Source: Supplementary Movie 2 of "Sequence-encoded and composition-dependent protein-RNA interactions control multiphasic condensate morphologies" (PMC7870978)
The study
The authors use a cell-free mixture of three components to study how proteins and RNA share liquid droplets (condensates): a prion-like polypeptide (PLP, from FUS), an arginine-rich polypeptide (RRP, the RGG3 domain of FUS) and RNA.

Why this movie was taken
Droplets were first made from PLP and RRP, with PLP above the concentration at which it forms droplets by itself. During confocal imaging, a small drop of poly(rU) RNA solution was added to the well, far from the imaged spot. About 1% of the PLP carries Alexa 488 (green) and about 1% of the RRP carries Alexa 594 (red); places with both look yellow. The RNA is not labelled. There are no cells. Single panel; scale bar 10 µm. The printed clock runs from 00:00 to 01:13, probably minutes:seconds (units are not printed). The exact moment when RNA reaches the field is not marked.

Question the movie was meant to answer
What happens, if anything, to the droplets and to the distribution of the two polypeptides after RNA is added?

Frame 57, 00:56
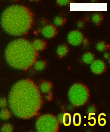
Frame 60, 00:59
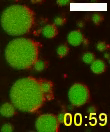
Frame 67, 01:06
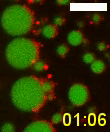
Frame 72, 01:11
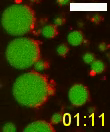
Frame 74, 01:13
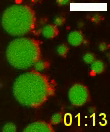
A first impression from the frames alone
PLP droplets and free RRP-rich bodies travel in opposite directions. Seen: the middle large PLP droplet and the small droplets behind it creep toward the side that lost RRP first. Free RRP-rich specks mostly move the other way. One speck crosses about 1.5 µm between 00:58 and 00:59, and a body near the lower large droplet appears to travel several µm away from the RNA side between 01:06 and 01:08, if it is the same body. Inference: a single uniform flow cannot carry both. Possible causes are opposite responses to the RNA, charge or salt gradient (diffusiophoresis, or wetting and interfacial-tension gradients), or flow that differs with height. The counter-motion may itself sort the two phases in space and drive RRP-rich bodies onto PLP surfaces. The notes treated the body transport simply as flow.

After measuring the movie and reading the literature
Opposite travel of droplets and RNA-rich specks unproven
A few protein droplets creep slowly toward the side the RNA comes from, but only six loose red specks could be followed and they show no reliable opposite direction; in the paper's other movie the first red specks move away from the RNA and later ones move toward it.

The reader saw PLP droplets creeping toward the side that lost RRP first while RRP-rich specks moved the other way, and proposed opposite responses to the RNA. The decisive tests (inert beads, several heights, reversed RNA side, buffer only) cannot be run on these files. The one that can, tracking all free bodies in this movie, did not support the claim: five of six linkable bodies end farther left, which chance often gives (p=0.22).

The creep is real but narrow. Of 14 droplets measured at both edges, only the middle large one clearly translates before frame 57; the upper large and lower ones mainly grow. Later all three large left-hand droplets move right by 0.9-1.7 px on both edges, and small left-border droplets follow. The middle droplet covers about 1.35 µm, speeding up by about frame 31 as RRP is being lost. Stage drift is excluded. Most droplets elsewhere look stuck, so they cannot report flow.

The speck used as evidence does step 1.45 µm left, but an object that is probably the same speck later ends slightly right of its start. Such a step is ordinary diffusion. The 4.1 µm step is too long for diffusion, implying flow or a wrong match.

The other movie is mixed, and part of it speaks against my reading. At frames 60-80, the first red bodies move away from the RNA (18 of 22 tracks), while green movers in the same region show no direction (8 of 15). The result survives most linking settings but weakens in the strictest, and my mislinking null was inconclusive. So the two phases can differ briefly. Yet green did not travel the opposite way there, and red bodies then reverse: at frames 100-125 only 48 of 191 in the upper field and 28 of 77 in the lower still move away. A sustained counter-motion set by composition should not reverse. Unsteady flow after pipetting, perhaps with a short outward push on newborn bodies, fits better. That cause is inference.

The paper does not discuss directed travel. Fig. 3a shows this field without tracks, the buffer control shows some droplets changing position, Fig. S20 shows fusions, and the authors describe stochastic diffusion. The nearest opened paper, by overlapping authors, reports diffusiophoresis of Arg-rich peptide condensates in salt gradients; droplets swimming toward dissolution and opposite motion of two types in simulation are also published. The idea is sensible, but these movies do not establish it.

The printed clock seems to count frames about 1.6 s apart, so speeds read from it would be too high.

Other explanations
1. Opposite phoretic responses to the RNA gradient. For: L2 and small left droplets creep toward RNA; the largest body steps point away; early red bodies in Movie 1 go away (18 of 22). Against: 5 of 6 in Movie 2 is p=0.22; Movie 1 green movers do not counter-move in the same place; red reverses at 100-150; at 80-100 red is null (33 of 80 down, -0.13, CI -0.34 to 0.07) and lower green leans away (+0.46, CI 0.03 to 1.03). About 10%.
2. Height-dependent or recirculating flow giving steady opposite transport. For: regional creep, a step too long for diffusion. Against: reversals; single plane. About 15%; untestable here.
3. A transient outward push of newborn RRP-RNA bodies only, at the front. For: Movie 1, frames 60-80. Against: mislinking along a front that advances 1.79 µm/frame is not excluded. About 20%, compatible with the best reading.
4. Droplet creep as swimming toward destabilising RNA (dialytaxis). For: direction and timing of L2. Against: most of 14 droplets do not translate; Movie 1 drift toward the RNA exists at frames 0-30, before the tracked front. About 25% as a contributor to creep.
5. Growth and fusion moving centres. For: L1, L3, L4 before frame 57. Against: L2. Explains part.

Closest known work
Nearest: PMC10402192 (opened, passages), overlapping authors: Arg-rich peptide-ssDNA condensates migrate in NaCl gradients by charge-dependent diffusiophoresis; without a salt gradient a condensate wave advances by forming and dissolving, not travelling. Same: RRP-RNA-like bodies, moving front. Differs: salt gradient, microfluidics, one condensate type.
PMC11082165 (opened, passages): BSA droplets swim toward conditions favouring dissolution. Same: possible kind of pull on PLP-RRP droplets. Differs: no RNA, no second phase moving oppositely.
PMC11223496 (opened, passages): simulations in which two condensate types move in opposite directions. Same idea; theory, fuel-driven.
PMC11053090 (not opened, listing only): coacervate surface charge by microelectrophoresis.
Left as new if true: measured opposite motion of two protein phases in an RNA gradient, which these movies do not establish.

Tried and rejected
Stage drift as cause of creep: rejected (right half ≤0.15 px). Centroid shift as proof of translation: rejected for L1, L3 and L4 before frame 57 after tracking both edges. All-object tracking in Movie 1: medians near zero because most droplets are stuck; movers isolated by subtracting a running median and checked by cross-correlation with an injected shift; late green values there are meaningless. My earlier statement that red and green in Movie 1 are never distinguishable at the same time was wrong: they differ at frames 60-80 in the upper field. Scrambled-spot null for mislinking was too wide to decide. Simple red-peak lists in Movie 2 are dominated by rims. One script failed, rerun in a check.

